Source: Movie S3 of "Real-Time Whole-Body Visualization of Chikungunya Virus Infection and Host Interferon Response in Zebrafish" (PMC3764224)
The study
The authors inject chikungunya virus (CHIKV) into the bloodstream of zebrafish larvae about 3 days after fertilization, follow infected cells in the living animal, and examine the host type I interferon response.

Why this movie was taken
To follow, in one live larva, virus-infected cells together with cells expressing the interferon gene ifnφ1. The larva carries the ifnφ1:mCherry transgene (red: farnesylated mCherry driven by the ifnφ1 promoter) and is infected with CHIKV-GFP (green: GFP made from the viral genome in infected cells). Spinning-disk confocal fluorescence overlay, 10× objective, single view, anterior left, dorsal top. An opening annotated frame has a drawing locating the field on the larva, outlines and labels for the gut, yolk extension, fin and pigment cells, and a 100 µm scale bar. The main hematopoietic region lies immediately caudal to the urogenital opening; the region was chosen as rich in leukocytes. Hours post-infection (hpi) are printed top left, reaching 66 hpi; the frame interval is not stated. Larval growth shifts the imaged region somewhat towards the right and bottom.

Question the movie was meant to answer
How do the red and green signals in this region behave over the first days of infection, in number, position and movement, and do they coincide?

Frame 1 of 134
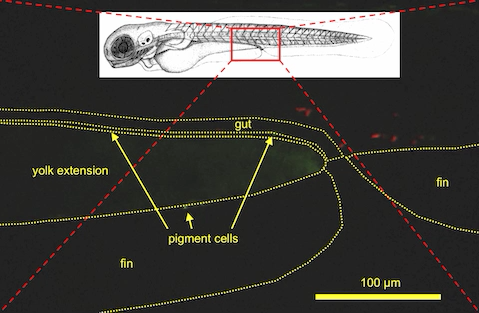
The larva is meeting an alphavirus with innate immunity alone, since functional lymphocytes are not expected at this age. CHIKV delivered into the blood can reach many tissues. In an infected cell it copies its RNA genome in the cytoplasm, and GFP made from that genome marks productive infection. In vertebrate cells generally, sensors of viral RNA switch on type I interferon genes, and secreted interferon then puts neighbouring and distant cells into an antiviral state. Here the ifnφ1 promoter drives membrane-targeted mCherry, so mCherry reports which cells have turned the gene on, with a delay for protein synthesis and maturation. The field spans the end of the gut and yolk extension and the hematopoietic tissue just caudal to the urogenital opening, where leukocytes gather. The test is whether interferon is made by infected cells themselves or by uninfected responders.

At the start, infection is not yet evident here: no discrete cell stands out with GFP, and the diffuse glow in the yolk extension is probably yolk autofluorescence. A few small, dim, elongated mCherry-positive profiles already lie above the hindgut and behind the opening, in or near the hematopoietic tissue. They are probably leukocytes with early or low reporter expression, but a single frame cannot establish their identity or motility.

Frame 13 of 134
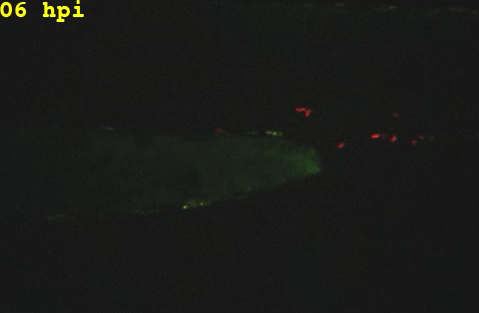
At 6 hpi the larva still shows no convincing productive infection here. The paired bright flecks along the upper and lower margins of the yolk extension lie where the pigment cells were outlined, so they are most likely pigment autofluorescence, and the diffuse glow is still best read as yolk.

The ifnφ1 reporter, by contrast, is already on in a handful of small cells: one branched or paired profile above the hindgut, one near the gut's end, several strung along the hematopoietic tissue behind it, and a faint one along the gut–yolk border. They keep the same positions and shapes as in the opening frame, which may be a dimmed copy of nearly the same moment, so neither their brightening nor their stillness can be taken as a response; my earlier "dim" reading was probably that dimming.

mCherry this early, given its maturation lag, probably reflects basal or very early promoter activity. None of these cells visibly carries GFP.

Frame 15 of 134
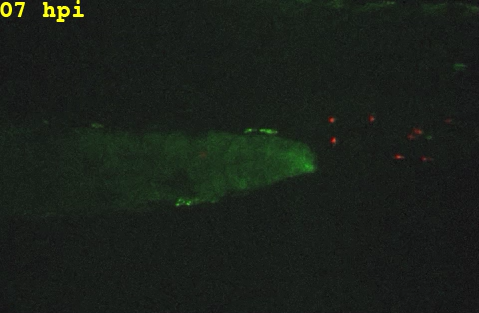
The cells expressing ifnφ1 are probably motile leukocytes moving through the hematopoietic region. Between the 6 and 7 hpi frames, the yolk tip and pigment cells shift only slightly, yet the mCherry-positive cells take up a new arrangement. The branched or paired profile above the hindgut is gone, and compact cells now lie just behind the yolk tip, with others scattered farther caudally. Individual paths cannot be traced across this gap, so some cells may have left the focal plane while others entered it. The count stays at roughly eight, which argues for redistribution rather than a wave of new induction. Neutrophils are one candidate, but shape alone does not identify them.

A faint, elongated GFP profile has appeared in the dorsal tail. It could be an early infected cell, possibly a muscle fibre, but it needs to persist and brighten to be convincing. Yolk, pigment cells and background all brighten together, so that gain does not indicate viral spread. No cell clearly carries both reporters.

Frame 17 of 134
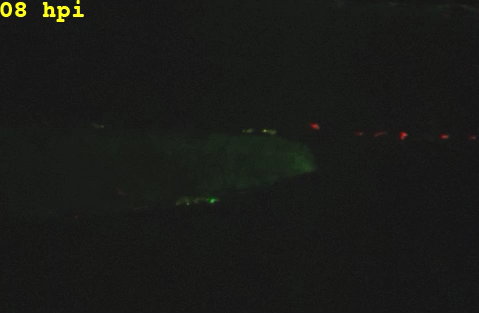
A first productively infected cell may be emerging at the ventral margin of the yolk extension. A compact spot at the caudal end of the pigment cells there is now much brighter in GFP, although yolk and neighbouring pigment have dimmed. It also lacks the mixed, two-channel signal those pigment cells now show, which fits broad autofluorescence. GFP at 8 hpi is plausible for a fast-replicating alphavirus, but the spot must persist to exclude a pigment granule. The faint dorsal tail profile is no longer visible, so my suggestion of an infected muscle fibre is weakened, though overall dimming could hide it.

The ifnφ1-expressing cells have rearranged again: about six remain, one just above the yolk tip and the rest roughly in a row extending caudally. This supports motile leukocytes, perhaps moving along or within a caudal vessel, although focal changes could contribute. With no rise in number, wider induction is not evident. The GFP spot carries no obvious mCherry.

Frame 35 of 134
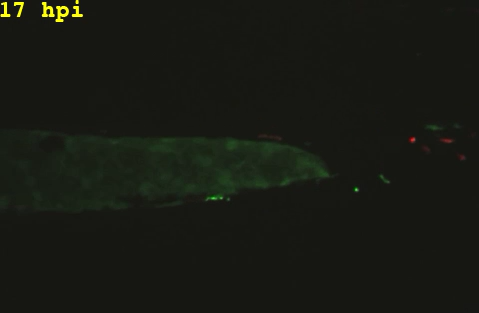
Productive infection has now taken hold at several fixed sites, while ifnφ1 expression remains in a separate, mobile population. An elongated GFP profile appears beside the hematopoietic tissue by 9 hpi, brightens by 12 and stays put. A compact cell and an elongated one become faintly visible behind the yolk tip at 13 hpi and are clear by 14, probably in or near the ventral fin. Their persistence fits resident infected cells, perhaps stromal or endothelial. The later onsets could reflect secondary spread or slower first-round replication. The spot on the ventral yolk margin also persists and becomes a short row of spots, strengthening the case for infection there, though pigment remains a caveat. The yolk extension brightens and becomes mottled while the dorsal pigment cells do not; its covering layer could be infected, but autofluorescence or focus could explain this.

The mCherry-positive cells keep rearranging. A bright, curved one lies over the ventral yolk extension only at 13 hpi and a bright, compact one on the gut–yolk border only at 14, as crawling leukocytes would appear in hourly views. By 17 hpi about five lie caudally near the elongated GFP profile, without clear overlap. Their number has not risen, so neither recruitment nor wider induction is established.

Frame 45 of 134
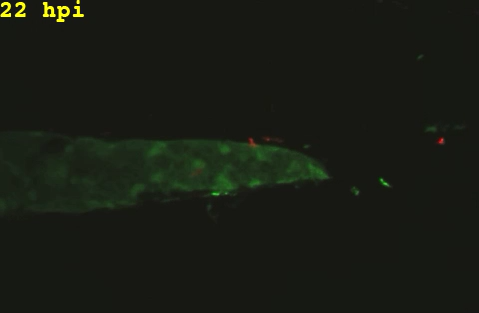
Infected cells hold their places while motile ifnφ1-expressing cells come and go around them. One mCherry-positive cell sits against the elongated infected cell behind the yolk tip at 20 and 21 hpi and is gone by 22 hpi, while the GFP-positive cell remains and brightens. This fits a leukocyte, perhaps a neutrophil or macrophage, briefly inspecting an infected cell; the partial overlap could be projection and does not show co-expression.

The compact infected cell nearby keeps its shape until 21 hpi, then looks irregular and dimmer, possibly an early sign of death. A small, elongated GFP profile emerges in the dorsal tail from about 18 hpi and brightens hourly at one site, as a newly infected cell would; it lies about 35 µm from the fleeting profile seen there at 7 hpi. Other faint GFP profiles emerge below the ventral yolk margin, probably in the fin. Brightening patches in the yolk extension keep their places, strengthening the case for infection of its covering layer, although overall brightness also rises.

One elongated, reddish profile along the gut–yolk border stays put throughout, but it occupies the site of the dorsal pigment cells, which shone in both channels at 6–8 hpi. It is probably pigment rather than an ifnφ1-expressing cell. Numbers still show no wider induction.

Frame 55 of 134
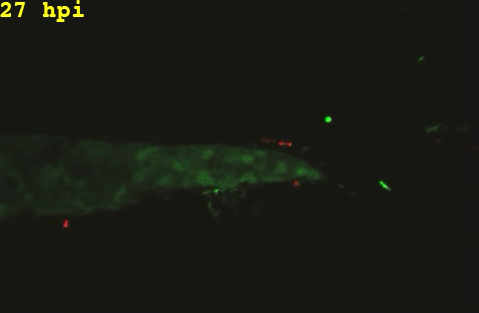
Infection turns over one cell at a time rather than spreading broadly. The compact infected cell behind the yolk tip fades and shrinks to a small remnant by 24 hpi and is barely detectable by 26, supporting the earlier suggestion that it was dying; lysis, shedding or engulfment could have removed it. Its elongated neighbour stays bright and fixed. Below the yolk extension, thin branching GFP processes become clearer, suggesting infected fin fibroblasts. A very bright, round GFP body above the yolk tip at 27 hpi has no precursor there an hour earlier, so it may be a detached, dying or engulfed infected cell rather than new infection. A similar spot, beside a faint linear streak, appeared briefly in the dorsal tail at 23 hpi.

The ifnφ1-expressing cells still redistribute along the yolk margins; one lies near the infected ventral spots at 23 hpi. None clearly carries GFP, and their number shows no sustained rise. The patches in the yolk extension's presumed covering layer have not spread.

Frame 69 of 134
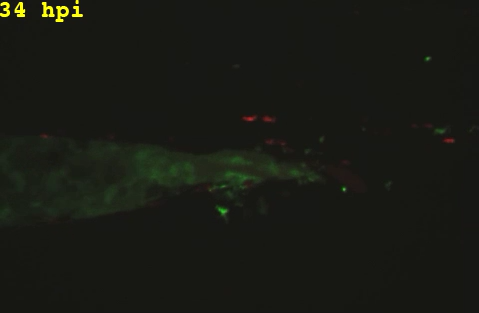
Individual infected cells are now collapsing, probably through the virus's cytopathic effect, while a new infected site brightens nearby. The elongated cell behind the yolk tip, stable for hours, contracts into a compact bright body by 29 hpi and is only a dim, irregular remnant by 33. A branching, presumed fin fibroblast below the yolk extension draws in its processes and becomes a bright, compact star by 33–34 hpi, perhaps entering the same sequence. Between the yolk tip and the collapsing cell, a small GFP body that is faint at 28 hpi becomes compact and bright by 33 without leaving its site; it could be a small infected cell or an infected fragment. No mCherry-positive cell clearly touches the elongated cell as it rounds, so killing by interferon-expressing leukocytes is not supported, although unlabelled phagocytes could clear the remains. The round GFP body lies about 30 µm farther headward at 28 hpi and is gone by 29, fitting a detached cell or debris carried along, possibly inside a phagocyte.

ifnφ1-expressing cells gather briefly at the yolk tip at 30 hpi. By 33–34 more mCherry profiles lie above the hindgut; some, faintly visible earlier, stay in place, suggesting local induction. The yolk and a diffuse patch behind it also redden, however, so increased display gain could explain part of the rise. GFP and mCherry remain separate.

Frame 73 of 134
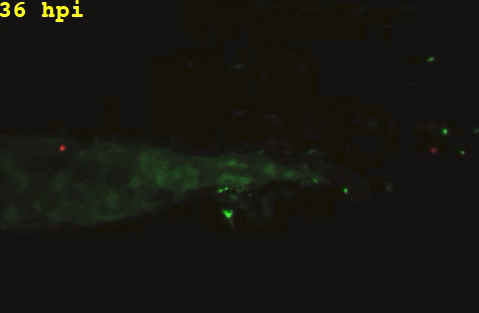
Infected cells continue to collapse one by one, as expected for alphavirus cytopathic death. At the ventral yolk margin, the row of GFP bodies that has marked infection since 8 hpi contracts into a short, bright body by 35 hpi and by 36 is a few separate beads, suggesting fragmentation, possibly apoptotic. Beside the hematopoietic tissue, an elongated infected cell shortens and brightens at 35 hpi, then becomes a compact, bright spot at the same site. Shrinkage concentrates existing GFP, so brightening need not mean more replication. A second, smaller GFP spot appears caudal to it at 36 hpi, either debris or a newly infected cell. The star-shaped, presumed fin fibroblast keeps its trailing process and has not yet broken up. No mCherry-positive cell clearly touches the collapsing cells.

ifnφ1-expressing cells keep rearranging: the pair above the hindgut changes shape by 35 hpi and is barely visible by 36, when one bright, compact cell lies over the yolk extension. The reddish yolk and diffuse caudal patch fade too, so display rescaling probably hides dimmer cells. This weakens my suggestion of local induction at 33–34 hpi. The reporters remain separate.

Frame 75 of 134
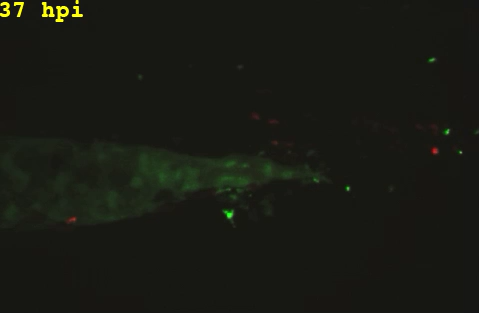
The ifnφ1-expressing population keeps patrolling while infected cells remain fixed. The compact mCherry-positive cell over the dorsal yolk extension is gone by 37 hpi, and an elongated one lies at the ventral margin. If this is one leukocyte, it crossed the yolk extension within about an hour, changing from rounded to elongated as crawling cells do, but two different cells are equally possible. The pair above the hindgut is visible again near its former sites without the yolk reddening, so those cells probably persisted below display level at 36 hpi. A caudal mCherry-positive cell stays put and brightens; it lies near infected cells without overlapping them.

The beads at the ventral yolk margin lose most of their GFP, leaving a thin, dim streak. This fits loss or clearance of a dying cell's contents, though focus or underlying pigment could contribute. The compact infected cell beside the hematopoietic tissue turns irregular, perhaps starting to fragment, whereas the star-shaped fin cell remains intact. A faint new GFP spot in the dorsal trunk needs to persist before it counts as infection.

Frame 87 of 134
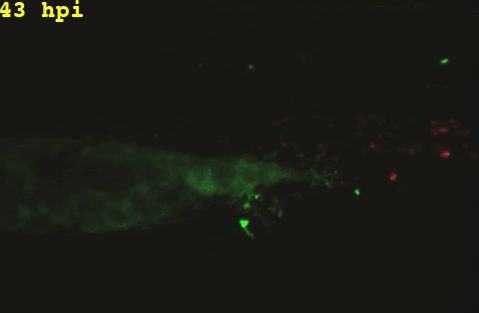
The ifnφ1-expressing population now looks larger in the hematopoietic tissue, while old infected cells vanish. By 42–43 hpi, mCherry-positive profiles form a denser scatter behind the yolk tip. Some sites were faintly positive earlier and the yolk does not redden, so display gain explains this less well than before; local induction or recruitment is plausible. The brightest caudal cell stays put apart from growth drift, while a neighbour moves steadily ventrally from 41 to 43 hpi, as a crawling leukocyte would. Others appear and disappear around the yolk tip.

The irregular infected cell beside the hematopoietic tissue dims at 38 hpi and is only a faint trace by 39, supporting death and clearance. The star-shaped fin cell, however, survives with a longer, clearer process, so my suggestion that it was beginning to collapse looks wrong. Small GFP bodies brighten between it and the yolk, either newly infected cells or debris. The faint dorsal trunk spot seen at 37 hpi did not persist, but another farther caudally stays put and slowly brightens; it shows in both channels, so pigment is possible.

The reporters are mostly separate. At 42 hpi only, a small GFP spot abuts the caudal edge of the stationary mCherry-positive cell. It could be debris being handled or a chance meeting, and does not show co-expression.

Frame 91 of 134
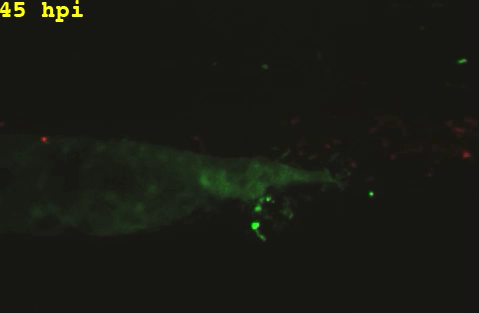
The infection is in a quiet phase, with surviving GFP-positive cells holding their sites while some ifnφ1-expressing cells keep moving among them. The star-shaped fin cell keeps its process, and the small bodies between it and the yolk persist without multiplying, so local spread is not evident. Behind the yolk tip, a small GFP body changes from slightly elongated to round, perhaps another cell collapsing. The elongated dorsal tail profile moves only with growth.

The mCherry-positive cell that had been heading ventrally now shifts caudally, faster than the growing tissue, and dims by 44 hpi; a faint profile farther caudally at 45 may be the same cell leaving focus. The brightest caudal cell again stays put. Many of the scattered profiles clear at 44 hpi remain near their sites at 45 but dimmer, just as a bright, compact cell appears on the dorsal yolk margin, probably after crawling or being carried in. Their dimming therefore need not mean ifnφ1 shut-off; display scaling or focus may contribute. The reporters remain separate.

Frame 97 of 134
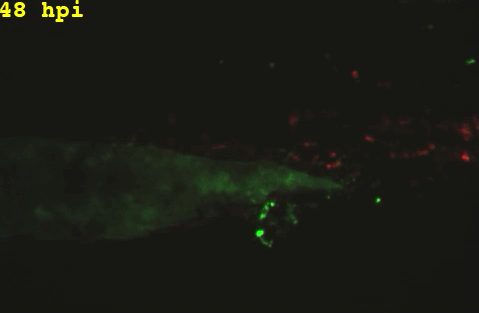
The hematopoietic tissue now holds more detectable ifnφ1-expressing cells, while infection does not visibly spread. From 47 hpi, mCherry-positive profiles brighten and form a denser cluster above the yolk tip and a row farther caudally, possibly along a vessel. The yolk also reddens slightly, so display gain contributes, but the scatter brightens more than the yolk and several sites hold cells not seen an hour earlier. Recruitment, local induction or slow mCherry build-up could add to the rise.

The bright cell on the dorsal yolk margin is probably the one lying well ventrally at 46 hpi, fitting a crawling leukocyte; it is gone by 47. Another mCherry-positive cell comes near the small GFP body behind the yolk tip at 47 hpi and is absent by 48, leaving that body in place. A new one in the dorsal trunk stays for both hours.

The star-shaped fin cell persists, though its process looks more beaded, perhaps early damage. One mCherry profile briefly overlaps a faint GFP streak above the yolk, then separates, suggesting projection rather than co-expression.

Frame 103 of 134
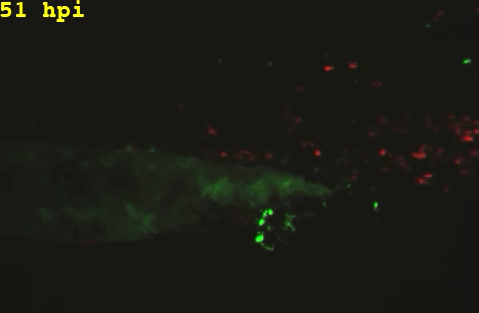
The ifnφ1-expressing population looks larger and more widespread, while productive infection stays confined to a few fixed cells. The cluster above the yolk tip breaks up by 49 hpi, when mCherry is dimmer throughout and the yolk loses red signal too, so display scaling explains part of that fall. By 51 hpi, mCherry-positive cells fill much more of the caudal hematopoietic tissue, and others lie along the gut–yolk border and in the dorsal trunk. The yolk reddens slightly again, but about twice as many mCherry-positive profiles are detectable as at 50 hpi, including bright ones at new places, so gain alone is unlikely. Leukocyte recruitment and new induction are both plausible; because mCherry is stable, its brightness reports past as well as current promoter activity.

The star-shaped fin cell and its beaded process persist, as does the small GFP body behind the yolk tip, which elongates slightly without fragmenting. A GFP spot over the yolk extension appears at 49 hpi, brightens, and is gone by 51, probably mobile debris or a detached cell rather than a new infection. The reporters still show no clear overlap, consistent with interferon expression mainly in uninfected responders.

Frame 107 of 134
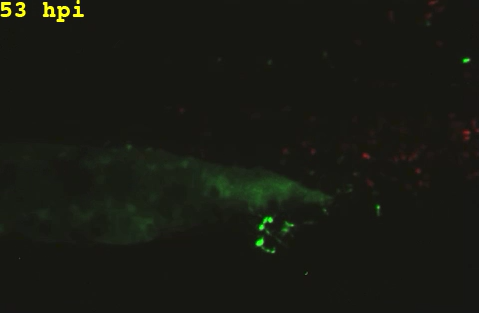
The ifnφ1-expressing population becomes less conspicuous, but this probably does not mean that the gene has shut off. By 52 hpi the bright pair in the dorsal trunk and most cells along the gut–yolk border have gone or dimmed, and by 53 the caudal hematopoietic scatter is dimmer as well. Stable mCherry should outlast promoter activity by many hours, so cell movement, focus or display scaling are likelier causes. Display scaling has a clear part: the yolk and faint reddish patches at the ventral yolk margin lose red signal together with the cells at 53 hpi. A bright elongated cell far headward on the dorsal yolk margin is seen only at 52 hpi, fitting a crawling leukocyte.

Infected fin cells persist without spreading. The star-shaped cell keeps its beaded process, and its branched neighbour changes outline, perhaps remodelling. Behind the yolk tip, the small GFP body elongates into a head and tail without breaking up. The reporters remain separate.

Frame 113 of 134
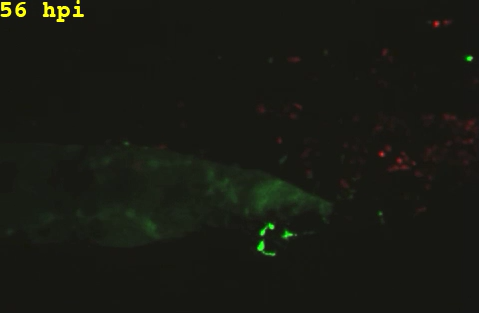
Infected fin cells are changing shape one at a time, while one new infected site may be emerging above the yolk. The branched GFP-positive cell beside the star-shaped one draws in its short branches by 55 hpi and is a brighter, compact body at 56, with one faint caudal process. This probably reflects process retraction early in cytopathic death, though it has not fragmented. The beaded process of the star-shaped cell now looks more continuous, weakening my suggestion of damage. The bodies nearer the yolk join into an arch, so they may be parts of one cell. Behind the yolk tip, the small GFP body dims. The elongated dorsal tail cell, GFP-positive since about 18 hpi, rounds up by 56 hpi while remaining very bright, perhaps starting to collapse. Above the dorsal yolk margin, a faint, elongated GFP profile is barely visible at 55 hpi and clearer at 56; it needs to persist to count as infection.

The ifnφ1-expressing cells keep rearranging: a bright row in the caudal hematopoietic tissue at 54 hpi loosens into a broad, dimmer scatter. A few mCherry-positive cells above the hindgut and in the dorsal trunk hold position, whereas one on the dorsal yolk margin may crawl headward. The reporters remain separate.

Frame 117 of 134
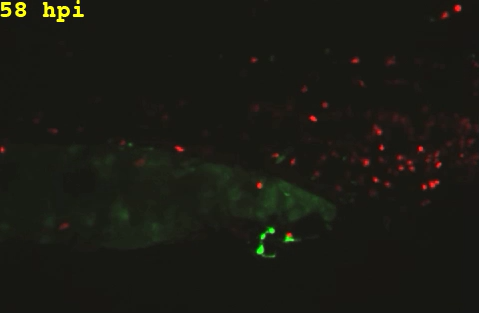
The bright ifnφ1-expressing population expands sharply between 57 and 58 hpi, probably mainly through leukocyte movement or a change in focus. Compact mCherry-positive cells multiply in the caudal hematopoietic tissue and also appear in the trunk and along and over the yolk extension. The yolk reddens slightly, so display gain contributes, but the brightest cells increase about fourfold, far more than the yolk does. New transcription and mCherry maturation would be unlikely to produce so many bright cells within an hour. Induction could have occurred earlier or elsewhere.

One mCherry-positive cell now caps the infected fin cell that had retracted its branches, replacing its short upward GFP projection in view. It may be a leukocyte inspecting or starting to engulf that cell; partial overlap in projection does not establish co-expression. Another touches the GFP profile above the dorsal yolk margin, which has persisted and brightened since 56 hpi. A thin GFP streak also becomes visible over the yolk extension, perhaps a newly infected cell in its covering layer. The arch-shaped fin cell remains intact. The rounded dorsal tail cell shrinks by 57 hpi and is essentially gone by 58, supporting collapse and clearance. The small GFP body behind the yolk tip also fades away.

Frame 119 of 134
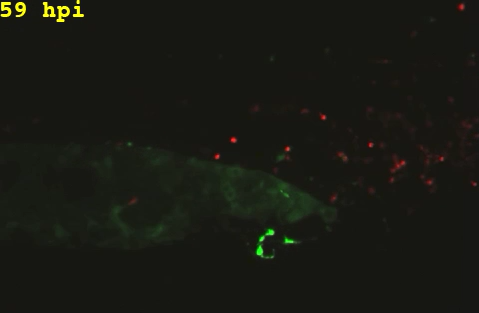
The sharp rise in bright ifnφ1-expressing cells at 58 hpi was transient, supporting movement or focus over new induction. By 59 hpi far fewer bright mCherry-positive cells remain in the caudal hematopoietic tissue, some in a tight chain that could lie along a vessel, and most of those in the trunk have gone or dimmed. Hardly any bright cell lies where one lay an hour earlier. Two compact cells now sit above the yolk extension. A focal shift probably contributes, since the yolk covering's texture changes too, and so does display scaling, because the yolk loses red signal. mCherry is too stable for this drop to mean that transcription stopped.

The mCherry-positive cell has left the infected fin cell, whose short GFP projection is visible again. This fits brief inspection or chance overlap and weakens my suggestion of engulfment. The arch-shaped infected neighbour persists, and the GFP streak over the yolk brightens at the same site. An mCherry-positive cell again lies against the GFP profile above the dorsal yolk margin.

In the hematopoietic tissue, mCherry now overlaps a faint GFP spot already present at 58 hpi. A leukocyte may be passing over or taking up infected debris; co-expression is not established.

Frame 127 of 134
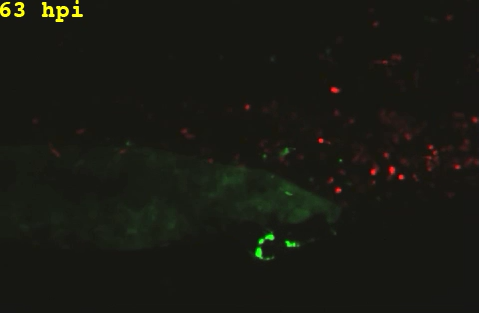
Low-level infection is probably becoming established at a few new sites in and near the hematopoietic tissue, while ifnφ1-expressing leukocytes keep circulating among them. Above the dorsal yolk margin, the elongated GFP profile first seen faintly at 55–56 hpi keeps its site, brightens and looks branched by 62–63, as a resident infected cell would. A small GFP spot beside it appears at 60 hpi and persists, but could be debris. The GFP streak over the yolk also holds its place.

An mCherry-positive cell touches the branched profile at 62 hpi and is gone by 63, again fitting a brief contact. The farther caudal GFP spot that mCherry overlapped at 59 hpi loses that overlap by 60, stays in place and brightens by 63, so my suggestion of debris uptake looks wrong.

Bright mCherry-positive cells are again numerous caudally and rearrange hourly; one at 63 hpi trails a thin tail, as crawling leukocytes do. The arch-shaped infected fin cell persists, while its compact neighbour looks lumpier, perhaps slowly degenerating. Co-expression is still not evident.

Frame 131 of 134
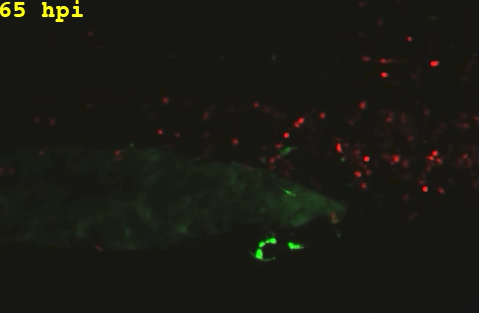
The larva keeps ifnφ1-expressing cells moving around a small, mostly fixed set of infected cells. Compact mCherry-positive cells rearrange each hour: three line up caudal to the persistent small GFP spot at 64 hpi and disperse by 65. More are then detectable above the hindgut and in the dorsal trunk. With mCherry so stable, this hour's change fits leukocyte traffic or focus better than new transcription. One elongated dorsal trunk profile stays put, so not all are mobile.

The branched infected cell above the yolk becomes slimmer and dimmer as mCherry-positive cells gather around it, without clear overlap; inspection or chance crowding are both possible. Its small GFP neighbour is hard to detect by 65. Over the yolk, a short GFP streak becomes a brighter spindle at the same site, perhaps an infected cell in the covering layer. The infected fin cells persist, the compact one with a less visible process.

An orange patch at the yolk tip mixes both signals, but mCherry lying over yolk autofluorescence, or pigment, could explain it; co-expression remains unproven.

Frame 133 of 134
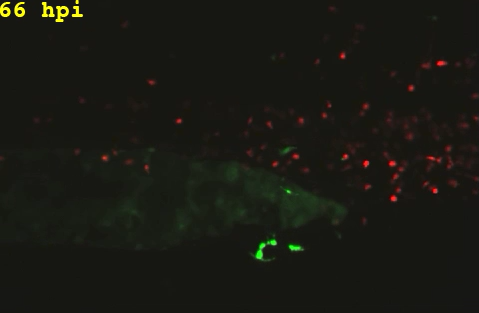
The infected cells hold their places while the ifnφ1-expressing population redistributes around them once more, as motile leukocytes would. Most compact mCherry-positive cells in the hematopoietic tissue and trunk take up new positions by 66 hpi. One bright, elongated dorsal trunk cell stays almost in place, whereas its neighbour with a long, thin tail is gone. The number detectable rises by about a fifth this hour without any reddening of the yolk; that is within earlier hourly swings, so it does not by itself show new induction. Dozens of cells are now detectable against a handful at 6 hpi. That long-term gain fits ifnφ1 induction plus recruitment, which this view cannot separate.

An mCherry-positive cell now abuts the small caudal GFP spot, with GFP at its edge: contact, debris uptake or projection, rather than proven co-expression. The orange patch at the yolk tip has largely faded, favouring a passing mCherry-positive cell over pigment.

The two infected fin cells, the branched cell above the yolk and the yolk spindle all persist. Interferon expression here therefore appears mainly in cells without detectable viral GFP, while infection remains sparse but not cleared.

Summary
Productively infected cells mostly stay at their sites, whereas cells that have switched on ifnφ1 form a separate, largely mobile population. At 6 hpi the larva has a handful of mCherry-positive cells and no convincing infection. GFP-positive cells become established between about 8 and 21 hpi near the ventral yolk margin, beside the hematopoietic tissue, behind the yolk tip, in the dorsal tail and in the fin. From about 22 hpi several shrink, round up or fragment and disappear one by one, fitting cytopathic death and clearance. Branched, presumed fin fibroblasts below the yolk extension persist to 66 hpi, while a few new infected sites probably appear from 55–60 hpi.

The mCherry-positive cells remain few until the low thirties, increase unevenly from about 42 hpi, and number dozens by 66 hpi, mainly in the hematopoietic tissue but also in the trunk and along the yolk. Sharp swings, as at 47–49, 51–53 and 57–59 hpi, coincide with small changes in the yolk's red signal, so display scaling contributes along with movement and focus. The later rise, from 60 to 66 hpi, occurs without yolk reddening. Other work identifies neutrophils and hepatocytes as ifnφ1-expressing cells in this model [PMC8138431]; this movie cannot.

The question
The movie answers it partly. The number of mCherry-positive cells clearly rises, and most change position every hour (frames 13, 45, 87, 113 and 133); after 46 hpi usually no more than about a third of bright ones have a counterpart in the same place an hour later. GFP-positive cells are few, mostly stationary apart from growth drift, and turn over individually (frames 45–75), with two fin cells lasting to the end. The reporters rarely meet: brief contacts or overlaps appear around 20–21, 42, 47, 58–59, 62 and 66 hpi, without proven co-expression. This supports interferon expression mainly in cells lacking detectable viral GFP. Hourly sampling, projection, focus, display scaling, autofluorescence and mCherry's long lifetime prevent firm conclusions about individual paths, recruitment versus induction, or low-level infection.

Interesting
1. Infected cells differ greatly in how long they last. Detectable GFP persists about 12 hours in the compact cell behind the yolk tip, 20 in its elongated neighbour, 30 at the ventral margin and beside the hematopoietic tissue, 40 in the dorsal tail and at least 45 in the star-shaped fin cell. Several round up while bright and vanish within a few hours. Cell-type tolerance or interferon protection could explain the spread. Confidence: high for the range, low for cause. Test with cell-type and death reporters, with and without interferon-receptor knockdown.

2. mCherry-positive cells briefly meet infected cells, for example at 58 hpi, and leave them in place. From 40 hpi such close approaches are about as frequent as when the infected positions are shifted along the body, so chance passage is enough to explain them. Confidence: moderate that no strong attraction is visible. Test with minute-scale z-stacks and neutrophil and macrophage reporters.

3. The mCherry-positive population grows late although detectable infection stays sparse. Infection elsewhere, sustained signalling, recruitment or accumulated stable mCherry could explain this. Confidence: high for the increase, low for cause. Test with uninfected controls, a destabilised reporter, ifnφ1 transcript measurements and photoconverted leukocytes.

